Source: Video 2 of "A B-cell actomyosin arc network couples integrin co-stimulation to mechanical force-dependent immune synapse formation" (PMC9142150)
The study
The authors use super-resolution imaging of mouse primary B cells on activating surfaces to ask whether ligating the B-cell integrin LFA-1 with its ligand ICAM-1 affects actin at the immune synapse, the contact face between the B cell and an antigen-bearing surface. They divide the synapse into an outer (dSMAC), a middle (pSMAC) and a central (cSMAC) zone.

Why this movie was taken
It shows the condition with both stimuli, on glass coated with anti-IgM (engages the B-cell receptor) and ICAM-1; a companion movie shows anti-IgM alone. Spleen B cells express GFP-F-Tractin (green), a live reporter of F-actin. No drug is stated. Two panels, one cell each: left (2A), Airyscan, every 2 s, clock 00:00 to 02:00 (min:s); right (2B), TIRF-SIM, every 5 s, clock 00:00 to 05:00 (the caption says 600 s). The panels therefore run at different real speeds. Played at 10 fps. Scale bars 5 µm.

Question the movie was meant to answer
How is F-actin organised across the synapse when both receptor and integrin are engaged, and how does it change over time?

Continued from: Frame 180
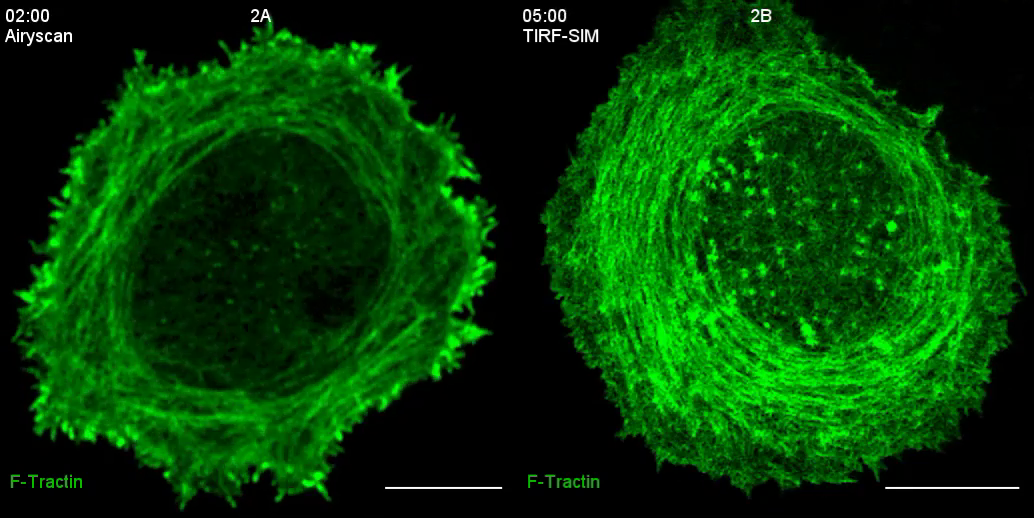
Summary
Each B cell maintains a zoned synapse by moving F-actin continuously inward through it. From 00:00 in both panels, F-Tractin shows a spiky dSMAC, a pSMAC of arcs encircling the centre, and an actin-poor cSMAC with scattered foci. Other work suggests Arp2/3 builds the rim and foci (PMC6917489), while formins make the arcs and myosin II organises and contracts them (PMC5560663); none of these is labelled here.

In the TIRF-SIM cell, pSMAC arcs slide toward the cSMAC for all five minutes, at about 5 nm/s overall and 10–15 nm/s in the mid-zone beneath the cSMAC, slowing at its border. The central meshwork shows no such flow and the cSMAC changes little in size, so arcs must be lost at its border about as fast as they arrive. Arcs crowd there around 03:50–04:30 and are ordered again by 05:00. cSMAC foci turn over in place, and one lower-margin site repeatedly dims and rebuilds. The cell also spreads slowly: its footprint grows by at least 8%, mainly along its upper side, and the cSMAC moves about 1 µm the same way. In the Airyscan cell, arcs persist while creeping inward at about 3–4 nm/s, and some dSMAC features run back from the edge at about 30 nm/s. One arc in mid-pSMAC curls into a ring and vanishes between about 00:54 and 01:10.

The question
The movie largely answers the question. Organisation: with both stimuli, B cells arrange F-actin into a spiky dSMAC, concentric pSMAC arcs and an actin-poor cSMAC with foci, seen in both cells at 00:00 and still present at 02:00 and 05:00. Change over time: the zones are a steady state kept up by centripetal flow, fast in parts of the dSMAC, slow in the pSMAC and absent in the central meshwork; a slim arc bundle, for example, can be followed inward from about 02:45 to 04:30. Individual filaments are not followed all the way from rim to centre, so how rim actin becomes arcs remains open. On LFA-1, the two cells in the companion anti-IgM-only movie show weaker, less circumferential arcs, which fits a role for integrin engagement in organising them, but this is two cells per condition. In another companion movie of both stimuli, myosin IIA lies along the pSMAC arcs and is nearly absent from rim and centre, which supports contraction as the drive without proving it.

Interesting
1. Repeated assembly at one cSMAC site. The lower-margin focus is nearly lost at 02:15–02:20 and dims again near 03:10, 04:05 and 04:40–04:50, rebuilding each time, perhaps at a receptor cluster or uptake site. The intervals are irregular. Confidence: moderate for recurrence; no evidence for a rhythm. Test: faster imaging with labelled Arp2/3, receptor and clathrin, with and without Arp2/3 inhibition.

2. Arc slowing, crowding and buckling. Arcs slow where they meet the cSMAC, and clumps recur at that border; in the Airyscan cell, an arc buckles into a ring well outside it. Arcs may be compressed ahead of disassembly. Confidence: high for flow and slowing, moderate for crowding as its result, low for the disassembly mechanism. Test: myosin IIA and cofilin imaging, acute myosin inhibition and a membrane marker in TIRF.

3. Lasting asymmetry of the synapse. The TIRF-SIM cell's arc band stays thick on one flank and thin along the upper side, where the edge advances, and flow is fastest beneath the cSMAC. Uneven LFA-1 engagement or front–rear polarity could cause this; in primary T cells, ICAM-1 engagement slows actin flow (PMC5778112). Confidence: high in this cell, unknown generally. Test: image open LFA-1 and the centrosome across many cells, and vary ICAM-1 by micropatterning.

